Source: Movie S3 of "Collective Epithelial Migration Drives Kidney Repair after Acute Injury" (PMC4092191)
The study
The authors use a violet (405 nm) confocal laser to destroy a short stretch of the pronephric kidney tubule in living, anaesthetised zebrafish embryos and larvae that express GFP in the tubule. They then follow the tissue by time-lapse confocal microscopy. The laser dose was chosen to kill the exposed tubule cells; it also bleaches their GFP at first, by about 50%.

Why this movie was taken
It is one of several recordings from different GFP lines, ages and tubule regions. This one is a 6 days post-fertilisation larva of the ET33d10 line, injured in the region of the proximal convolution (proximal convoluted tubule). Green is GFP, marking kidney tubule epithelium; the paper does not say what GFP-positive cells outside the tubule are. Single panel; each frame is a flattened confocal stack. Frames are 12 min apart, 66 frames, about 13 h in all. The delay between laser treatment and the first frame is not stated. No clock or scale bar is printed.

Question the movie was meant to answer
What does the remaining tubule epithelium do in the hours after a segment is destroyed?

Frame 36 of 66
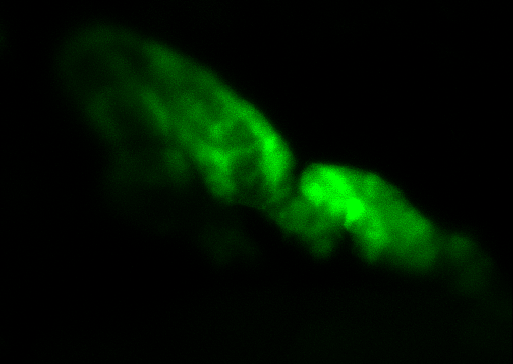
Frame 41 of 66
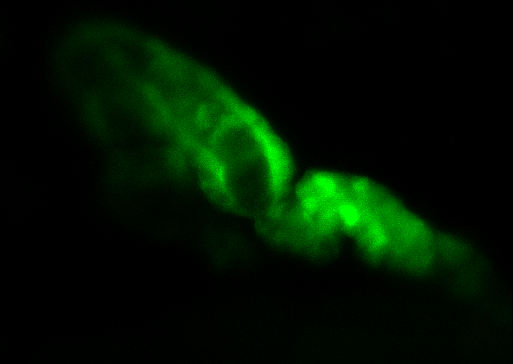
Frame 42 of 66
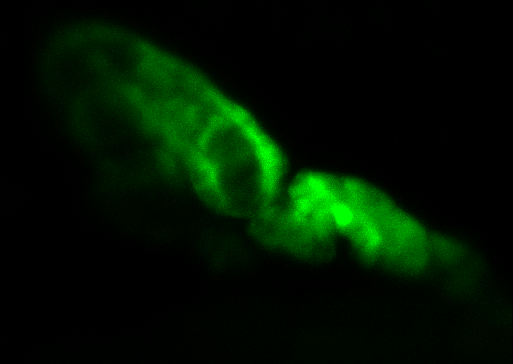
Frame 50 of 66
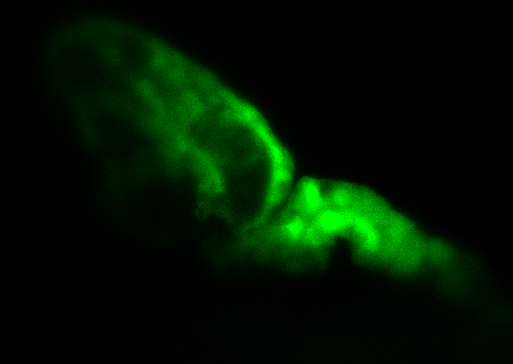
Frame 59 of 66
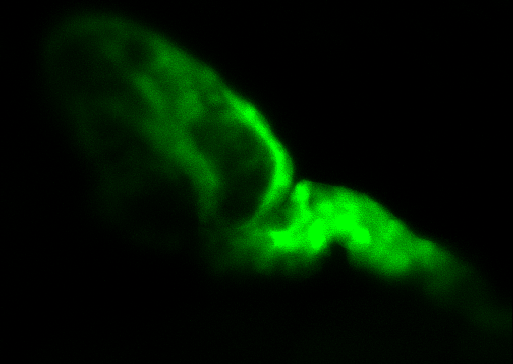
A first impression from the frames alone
Bright cell-like clumps travel past an indentation that itself stays almost still. The dark notch is present by about frame 14 and then keeps nearly the same position to the end. Between about frames 41 and 59 the large bright bead passes from the rear side of the notch to its front side, and the signal arches over it. If the notch were only the rear edge of a moving lobe, it should travel with the cells. A fixed notch with tissue passing over it suggests (inference) an unlabelled obstacle, such as a vessel or another organ, a local anchorage to basement membrane, or a pivot where the sheet bends. It also gives a reference inside the tissue, independent of the muscle, that the bright material really moves forward. The notes treat the notch only as an outline feature.

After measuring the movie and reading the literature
Repairing kidney cells pass a nearly fixed notch
In one wounded zebrafish kidney tubule, the cells closing the gap move past an almost stationary notch that was already there before the dead cells fell away, which fits cells refilling the old curved tube rather than meeting a new obstacle.

What cannot be tested comes first: this is one notch in one fish, in a flattened stack, with no marker for tubule wall or vessels. None of the four other movies opened shows a bent tubule.

After a laser kills a loop of the proximal tubule, surviving distal tissue creeps forward to close the gap. The first reader saw bright clumps pass a dark notch that stayed almost still. The pixels agree. Five of five tracked spots move towards the wound faster than the notch. For four of them, over frames 36 to 56, the speed is 0.7 to 2.0 pixels per frame relative to muscle, against 0.2 for the notch. One of the five, the large bead, passes close above the notch at about frames 46 to 50. It then merges, so its later identity is uncertain, and a stricter tracker held it in only 23 of 31 frames. The notch is not perfectly still: it drifts about 8 pixels late in the movie.

The more telling evidence is at the start. In frames 1 to 3, before the dead loop falls away, an indentation already sits there. It is lost in frames 4 to 14. From frame 15 it is found again in 52 of 52 frames, always within 15 pixels of the first position, and in 37 of 52 within 10. The lower edge of the advancing lobe starts 58 pixels from the old loop's edge and ends 1 to 4 pixels from it. A shape-correlation test looked impressive at first, but with tilt removed the empty control already gave 0.66, so I do not lean on it.

My reading, at about 70%, is that the notch is the inner corner of the old tubule course and that cells refill that course. The seen part is the pre-existing, nearly fixed notch and the cells passing it. The untested part is what holds it: basement membrane, neighbouring tissue or a vessel. The reader's 'fixed structure' idea is partly right; a new obstacle or pivot is not needed.

The paper already holds most of this. Figure 2B draws the old loop in this movie with the repair edge moving inside it. The text reports preserved basement membrane and cells confined to the tubule. In what I read it neither names the notch nor tracks cells past it. What remains new is small: the corner pre-dates cell loss and stays nearly fixed while five of five spots outpace it, in one larva. Single optical slices with a wall marker would settle the cause.

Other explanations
1. Unlabelled vessel or organ as the main cause (0.12). For: dark wedge; a cell abuts the tubule in Fig. 1C. Against: the notch pre-exists, so no new obstacle is needed; nothing labelled there. It may help set the original bend, and then overlaps with the best explanation.
2. Bead and notch at different depths, or brightness passed between stationary cells, as an important part (0.1). For: projection only; merging after frame 52; 14/31 tracker hits for the front spot. Against: 5 of 5 spots move coherently with the advancing edge. Needs single slices, not available.
3. Newly formed buckling or pivot (0.05). Against: notch present in frames 1-3.
4. Rear edge of the lobe travelling with cells (under 0.05). Against: 5 of 5 spots faster than the notch; S2 block does travel.
5. Drift, focus, bleaching or threshold (under 0.05). Against: raw and muscle-registered results agree, at 22, 40 and 60 grey. 90 grey fails before about frame 31.

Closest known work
Nearest: PMC4092191 (opened), the source itself: cells migrate to refill the outlined old loop, on preserved basement membrane, without leaving the tubule. Left as new: only the tracking of a nearly fixed corner and the finding that it pre-dates cell drop-out, in one fish.
PMC6131511 (opened, passages): laser injury of pronephros repaired by migration; describes the proximal hairpin; no repair round the bend in the passages read.
PMC3399848 (opened, passages): in development, collective migration builds the convolution; here cells follow an existing one.
PMC5688140 (opened, passages): kidney-line sheets migrate inside fixed microtubes in culture; same guidance idea, not in vivo repair.
PMC9455417, PMC9322613 (not opened): migratory response after pronephros injury.

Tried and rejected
Vertical muscle-edge detection was too noisy, so two-dimensional muscle correlation was used. The strict tracker lost the large bead and front spot, so those speeds use hand-linked peaks of a check. Shape correlation with frame 1 was demoted after the detrended control gave 0.66 at frame 9; distance of the lobe edge replaced it. Straight-tubule movies cannot test a bend. Physical scale was not used.

